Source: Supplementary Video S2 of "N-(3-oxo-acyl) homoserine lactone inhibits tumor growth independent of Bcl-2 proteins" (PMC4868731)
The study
The authors treat human tumour cells with C12, a lactone that the bacterium Pseudomonas aeruginosa uses as a quorum-sensing signal, and examine cell death, mitochondria and tumour growth.

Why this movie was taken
It appears to be the vehicle (DMSO) control for a pair of recordings of living A549 human lung carcinoma cells, without and with C12. Cells were transfected with a mitochondrial matrix-targeted GFP and perfused with 20 nM TMRE at room temperature; the two signals were excited alternately and are supplied as separate movies. This single-panel file shows red signal, taken to be TMRE, a dye that accumulates in mitochondria according to their membrane potential. Confocal imaging, 60x oil objective. The printed clock runs from 00:00 to 15:00, read as minutes:seconds, over 91 frames, so about 10 s apart. No scale bar. Identification rests on colour and file order; the frames carry no treatment label, and the time of DMSO addition is not given.

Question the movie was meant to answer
How do TMRE intensity and the shape and arrangement of mitochondria behave over the recording under the vehicle condition?

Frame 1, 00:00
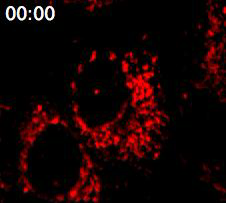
These A549 lung carcinoma cells keep their mitochondria energised: the respiratory chain pumps protons out of the matrix, leaving it strongly negative, and that potential drives ATP synthesis and protein and calcium import. TMRE, a permeant cation, follows the voltage inward, so at 20 nM, a dose generally used below quenching, a mitochondrion that depolarises should lose dye and dim. Fission, fusion and transport along microtubules set the organelles' shape and place. This recording, apparently the DMSO control, asks whether potential and shape hold for 15 minutes without C12, so that any change under C12 can be separated from effects of solvent, bleaching or illumination.

At the start the cells are polarised, since TMRE is concentrated in discrete bodies while the cytoplasm and nuclei stay dark. Two neighbouring cells show their mitochondria wrapped around large, dye-free nuclei; one packs most of them into a dense mass on one side of its nucleus, leaving only scattered ones opposite. The bodies look like dots and short rods, though crowding and coarse resolution could hide connections. The lone spot over that nucleus is probably a mitochondrion above or below it, or in a nuclear fold. Dimmer mitochondria may be less polarised or simply out of focus.

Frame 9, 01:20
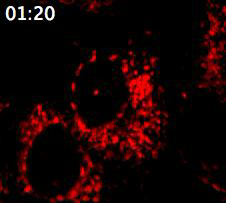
The mitochondria keep their charge while jostling locally, as expected of energised organelles in unstressed cytoplasm. TMRE stays concentrated in discrete bodies in both neighbouring cells, and the nuclei and cytoplasm stay dark. Respiration is therefore still balancing proton return through ATP synthase and leak, with no sign of dye loss in this first stretch.

Movement is short-range. The scattered mitochondria beside the sparse side of the nucleus tilt or shift by about a body length or less, and the network below the nucleus changes its fine pattern from frame to frame. Motor pulls on microtubules, actin forces and thermal jiggling probably all contribute, with room temperature slowing the motors. The dense juxtanuclear mass looks somewhat more compact by the end; its members may be drawing together, but a slight focus change could look the same, and fusion cannot be resolved here. The lone mitochondrion over the nucleus hardly moves, which fits one confined against the nuclear surface or in a fold.

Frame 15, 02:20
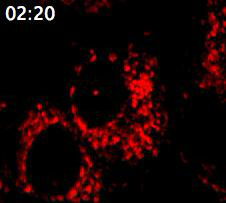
The mitochondria hold their potential through another minute: TMRE stays concentrated in both cells, nuclei and cytoplasm stay dark, and the two populations keep their perinuclear layout. Proton pumping is apparently still keeping pace with leak and ATP synthesis.

What changes is the shape and pose of individual organelles. On the sparse side of the upper nucleus, one slender rod folds within ten seconds, between 01:20 and 01:30, into a short forked body, which then dims. Another mitochondrion near the top rounds up, and a third comes to look like two joined or adjacent dots. The matrix GFP recorded in parallel shows the first body taking the same forked shape at the same moment, so it has changed form rather than simply lost dye; a motor pull or a released attachment could act that fast. Its TMRE briefly dims more than its GFP around 02:00, so a small local fall in potential is possible. The paired dots could mark constriction or early fission, or a rod tipping out of the optical section; separation is not established.

Below the nucleus, mitochondria reshuffle into slightly coarser clumps. The juxtanuclear mass does not clearly tighten further, which weakens the earlier suggestion of progressive clustering.

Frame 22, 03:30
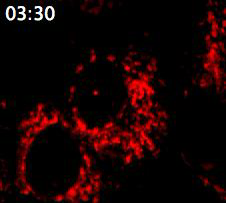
The mitochondria stay charged while their arrangement loosens and shifts locally. TMRE is still concentrated in the organelles, with no general spread into cytoplasm or nuclei. Within that, the upper cell dims slightly: its mitochondria carry about 4% less TMRE than at 02:20, with matrix GFP, recorded in parallel, down by only about 2%, and the nearly stationary mitochondrion over its nucleus is about a tenth dimmer. Dye bleaching or a very modest fall in potential could do this; the lower cell does not dim.

The juxtanuclear mass opens small gaps, most clearly from about 03:20, so the early compaction was probably not the start of sustained clustering. Below the nucleus, separate clumps gradually align into a more continuous arc around a darker pocket. Microtubule motors could be drawing them together, or an unlabelled organelle could be displacing them; fusion is not shown.

On the sparse side, the bright rod at the lower nuclear edge hooks at its tip, then that tip looks like a dot joined only by dim signal. Bending out of the optical section or constriction could explain this. The earlier paired dots now look like one tapered body, weakening the fission reading. In the cell to the far right, mitochondria come to form a longer streak, through alignment or elongation.

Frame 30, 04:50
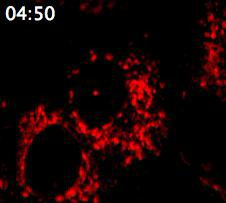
The mitochondria keep their potential while their local arrangements dissolve and re-form, so over this stretch shape is changing more than charge. TMRE stays concentrated in both cells without spreading into cytoplasm or nuclei, and the lone mitochondrion over the upper nucleus stays put and charged.

The clearest change is between the juxtanuclear mass and the mitochondria below it. From about 04:00 a sparse zone widens there, while mitochondria on its lower side line up into a branching chain toward the cell's outer edge. Microtubule transport probably sorts them this way, though bodies leaving the optical section would also open a gap.

On the sparse side, the dot at the rod's tip looks joined to it again, weakening the constriction reading, while an upper mitochondrion turns, flattens and dims, probably by tilting. The arc around the dark pocket loses its faint lower strand, and the far-right cell's streak breaks into shorter clumps, so both earlier patterns were more likely temporary alignments than fusion.

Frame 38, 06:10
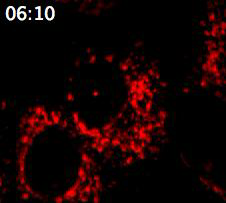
The mitochondria stay energised through another 80 seconds: TMRE remains concentrated in both cells, nuclei and cytoplasm stay dark, and the lone mitochondrion over the upper nucleus keeps its place. The upper cell's mitochondria have nevertheless lost about a tenth of their TMRE since the start, whereas their matrix GFP, recorded in parallel, has not fallen. Mitochondria leaving the optical section would dim both, so slow bleaching of the dye or a modest fall in potential is more likely.

On the sparse side, a rod beside the nucleus shortens by about 05:20 into a compact body that stays bright. It has either rounded up or turned end-on, and its retained dye argues against depolarisation. Its upper neighbour fades to faint dots and its GFP fades too, as expected of a mitochondrion leaving the optical section. A dot at the opposite nuclear edge becomes a thin streak along the envelope around 05:30, perhaps as a mitochondrion turns or stretches there.

The juxtanuclear mass opens a clearer dark pocket in its lower half, possibly around an unlabelled organelle. Below it, the branching chain breaks into clumps and small bodies partly refill the sparse zone, so that sorting was temporary. Under the nucleus, mitochondria align into a smoother band; fusion remains unproven.

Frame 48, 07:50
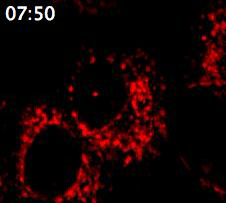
The mitochondria keep their potential while some line up along what are probably cytoskeletal tracks or the nuclear surface. TMRE stays concentrated in both cells and the lone mitochondrion over the upper nucleus barely changes, so there is still no sign of general depolarisation near mid-recording.

On the sparse side, the compact body appears to leave a small piece behind. At 06:50 it carries a short tail, at 07:10 it has moved up the nuclear edge with a small, dim dot touching its trailing end, and from 07:20 the two are apart. The matrix GFP, recorded in parallel, shows the same sequence. Unequal fission fits this best, though a tether too thin to resolve or a second mitochondrion entering the optical section is not excluded; a similar small dot sat beside the same rod around 04:00. Both pieces retain TMRE.

Along the lower nuclear margin, separate bodies become a thin, nearly continuous line. In the far-right cell, an outlying dot stretches by 07:00 and then aligns with mitochondria at that cell's lower edge, probably by microtubule-based movement.

The pocket in the juxtanuclear mass persists with mitochondria around it, favouring an unlabelled organelle over a chance gap. A strand running down from it around 07:00 soon breaks up, as earlier alignments did.

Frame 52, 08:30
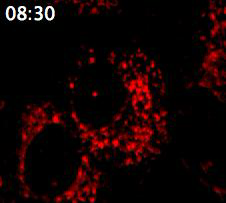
The mitochondria stay energised, and the abrupt change at the end reflects a different optical section through the cells rather than sudden fragmentation. Until 08:20 they only jostle: the pocket in the juxtanuclear mass persists, and the dot at the lower edge of the sparse side stretches along the nuclear margin toward its neighbours.

Then, within 10 seconds, several cells change together. The upper cell shows many small, separate mitochondria in its upper region, the line under its nucleus breaks up, signal from the cell at the top edge roughly doubles, the lower cell loses nearly a third of its signal, and the far-right cell dims. Fission or depolarisation would hardly strike so many cells at once and in opposite directions. The matrix GFP, recorded in parallel, jumps in the same frame, and the upper cell's TMRE stays in proportion to it, as a focus step requires.

A faint body over the lower nucleus, visible at the start and almost lost by 07:50, comes back clearly at 08:30, as expected of a mitochondrion above or below it; it suggests that focus had been drifting slowly before the step. The lone one over the upper nucleus keeps its signal. Mitochondrial counts and raw brightness across this step should not be compared directly.

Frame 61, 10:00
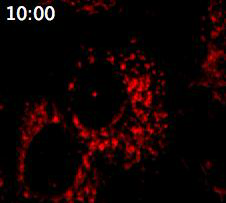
The mitochondria remain energised in the new optical section, and they go on rearranging without signs of progressive fragmentation. TMRE stays concentrated in the organelles while cytoplasm and nuclei stay dark. The lone mitochondrion over the upper nucleus holds its place but dims by about a quarter between 09:20 and 09:50; its matrix GFP, recorded in parallel, falls by a smaller amount, so a slight focus shift explains at least part of this. The small separate bodies at the top of that cell persist without the pattern spreading, which still fits a focus step better than a fission wave.

Along the nuclear margin below the juxtanuclear mass, a short body gives way between about 09:20 and 10:00 to a thin streak hugging the envelope. A mitochondrion may be stretching or turning there, or neighbours may be aligning.

Below the mass, the crowded group loosens, and by 09:20–09:40 several rods point toward the cell's outer edge, probably along microtubules, though no sustained outward transport is established. The pocket in the mass opens on its lower side around 09:20 and is less clearly enclosed by 10:00, so any organelle filling it has moved, or its surrounding mitochondria have.

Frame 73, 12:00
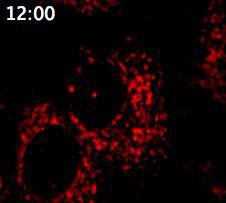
The mitochondria remain energised for two more minutes while more of them line up along the upper cell's nuclear envelope. TMRE remains confined to the organelles, and the lone mitochondrion over that nucleus regains the brightness it had lost, so its dimming was not a lasting depolarisation. The cell's mitochondria as a group dim by a few per cent more while their matrix GFP, recorded in parallel, stays level, continuing the slow trend seen earlier.

On the sparse side, the rod at the lower nuclear edge becomes part of a longer strand by about 11:00, and this persists to 12:00. Beside the juxtanuclear mass, separate bodies give way from about 11:20 to an elongated one along the upper margin. The perinuclear cytoskeleton probably guides this alignment; end-to-end fusion is possible but unresolved. The streak below the mass lasts until about 11:40, then looks like a brighter short body with a faint remnant, so it was probably several neighbours or one mitochondrion tilting.

The mass again shows small dark pockets around 11:00–11:40, but their outlines keep changing, weakening the case for one stable organelle. The sparse side's compact body rounds up yet stays bright, showing that a rounded shape here does not mean depolarisation.

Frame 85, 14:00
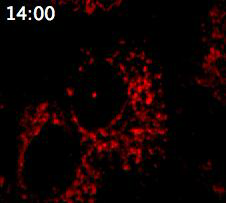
The mitochondria remain energised while the perinuclear alignments prove reversible, with some strands re-forming as others break up. TMRE stays confined to the organelles in both cells, and the lone mitochondrion over the upper nucleus holds its place and signal, so proton pumping apparently still matches leak.

Below the juxtanuclear mass, the short body lengthens again at about 13:00 into a thin streak along the envelope, which by 14:00 seems to reach the mass. Its return favours a slender mitochondrion that stretches or tilts in and out of the section, though aligned neighbours remain possible. The elongated body along the upper margin, by contrast, shortens, so it was probably not a lasting fusion product.

At the mass's outer edge a rod becomes compact yet stays bright. On the sparse side, an upper body gives way to dimmer dots late on, through fission or focus. In the cell at the top edge, mitochondria form a thin, curved strand, suggesting that tubular forms persist.

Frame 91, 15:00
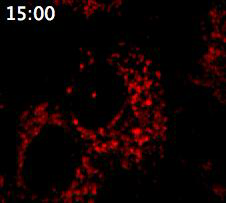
The mitochondria reach the end of the recording still energised, but one of them loses part of its charge for a moment. Between 14:00 and 14:10 the lone mitochondrion over the upper nucleus loses nearly half its TMRE, stays dim at 14:20, and regains most of it by 14:50. It does not move, its matrix GFP, recorded in parallel, stays nearly level, and the cell's other mitochondria do not dim with it, so a transient depolarisation fits better than a focus change. In other cells, individual mitochondria depolarise briefly and spontaneously without altering their neighbours (PMC3228761); what triggered it here is not shown.

The streak along the envelope below the juxtanuclear mass lasts the whole minute and looks smoother by 15:00, favouring one slender mitochondrion, though closely aligned neighbours are not excluded. Other alignments dissolve: the row running outward below the mass breaks up by about 14:30, leaving a compact bright body, and the chain running from beneath the upper nucleus toward the lower cell opens a gap late on. The top cell's curved strand also breaks into clumps.

Over 15 minutes, then, short-range remodelling continues without general collapse of potential. The upper cell still ends with about a quarter less TMRE than it began with, against about 5% less GFP, so slow dye bleaching or modest depolarisation remains possible.

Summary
A549 mitochondria keep their matrix negative by pumping protons, and TMRE gathers there in response. Microtubules, motors, actin and fission-fusion shape and place the organelles. From 00:00 to 15:00, TMRE stays concentrated in mitochondria, leaving nuclei and cytoplasm dark, so the cells remain energised. The upper cell keeps most of its mitochondria on one side of the nucleus, while the lower cell keeps a perinuclear shell.

Within that layout the mitochondria keep rearranging. By 03:30 the juxtanuclear mass opens gaps, and by 07:50 some surround a dark pocket, which later becomes less clear. Rods shorten, round up or align, many alignments dissolve within minutes, and around 07:10–07:20 one compact body appears to leave a small piece behind. At 08:30 several cells change together in opposite directions, and the matrix GFP recorded in parallel jumps too: a focus step. At 14:10 the lone mitochondrion over the upper nucleus loses nearly half its TMRE, then regains most of it by 14:50. By 15:00 the upper cell's mass is looser and more punctate, and the lower cell's shell is dimmer and incomplete along its lower side.

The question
The movie answers most of it. TMRE shows no general collapse: it remains in the mitochondria throughout, and its pattern keeps matching the matrix GFP. In the companion C12 recording, by contrast, TMRE in GFP-labelled mitochondria falls by about 60% relative to GFP and spreads into the cytoplasm, mostly after 08:00. The perinuclear arrangement persists while individual mitochondria move and change pose.

Intensity is not perfectly steady. In the upper cell, the one with strong GFP, mitochondrial TMRE falls by about a quarter while GFP falls by about 5%. Their ratio declines gradually and does not change at the focus step, so focus is not the main cause; dye bleaching or modest depolarisation could be, and the movie cannot separate them. In the lower, far-right and top cells, whose GFP is very weak, slow focus drift and the step prevent such a comparison. Crowding hides true lengths and connections, and the unstated time of DMSO addition means an effect of the solvent itself cannot be isolated.

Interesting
The lone mitochondrion's dip at 14:10–14:20 looks like a transient depolarisation of one organelle. Its GFP, position and surroundings hardly change, and such spontaneous events are known in other cells (PMC3228761, PMC8278022). I am fairly confident the dye loss is real and unsure of its cause; one event, late in an illuminated recording, could reflect light stress. Faster imaging at several laser powers, with a matrix pH or calcium sensor, would test this.

The streak along the upper nucleus, below the mass, recurs near the same place at 00:00, 07:50, 10:00 and 15:00, fainter at 03:30. A mitochondrion may be held there by perinuclear microtubules or intermediate filaments. I am moderately sure the site is preferred, unsure that it is one organelle. Z-stacks with labelled tubulin and vimentin, then a photoactivatable matrix GFP, would test this.

The upper cell's mitochondria stay polarised to one side of the nucleus, perhaps around a centrosome. The asymmetry is clear, its cause a guess. Labelling the centrosome and Golgi, then applying nocodazole, would test it.

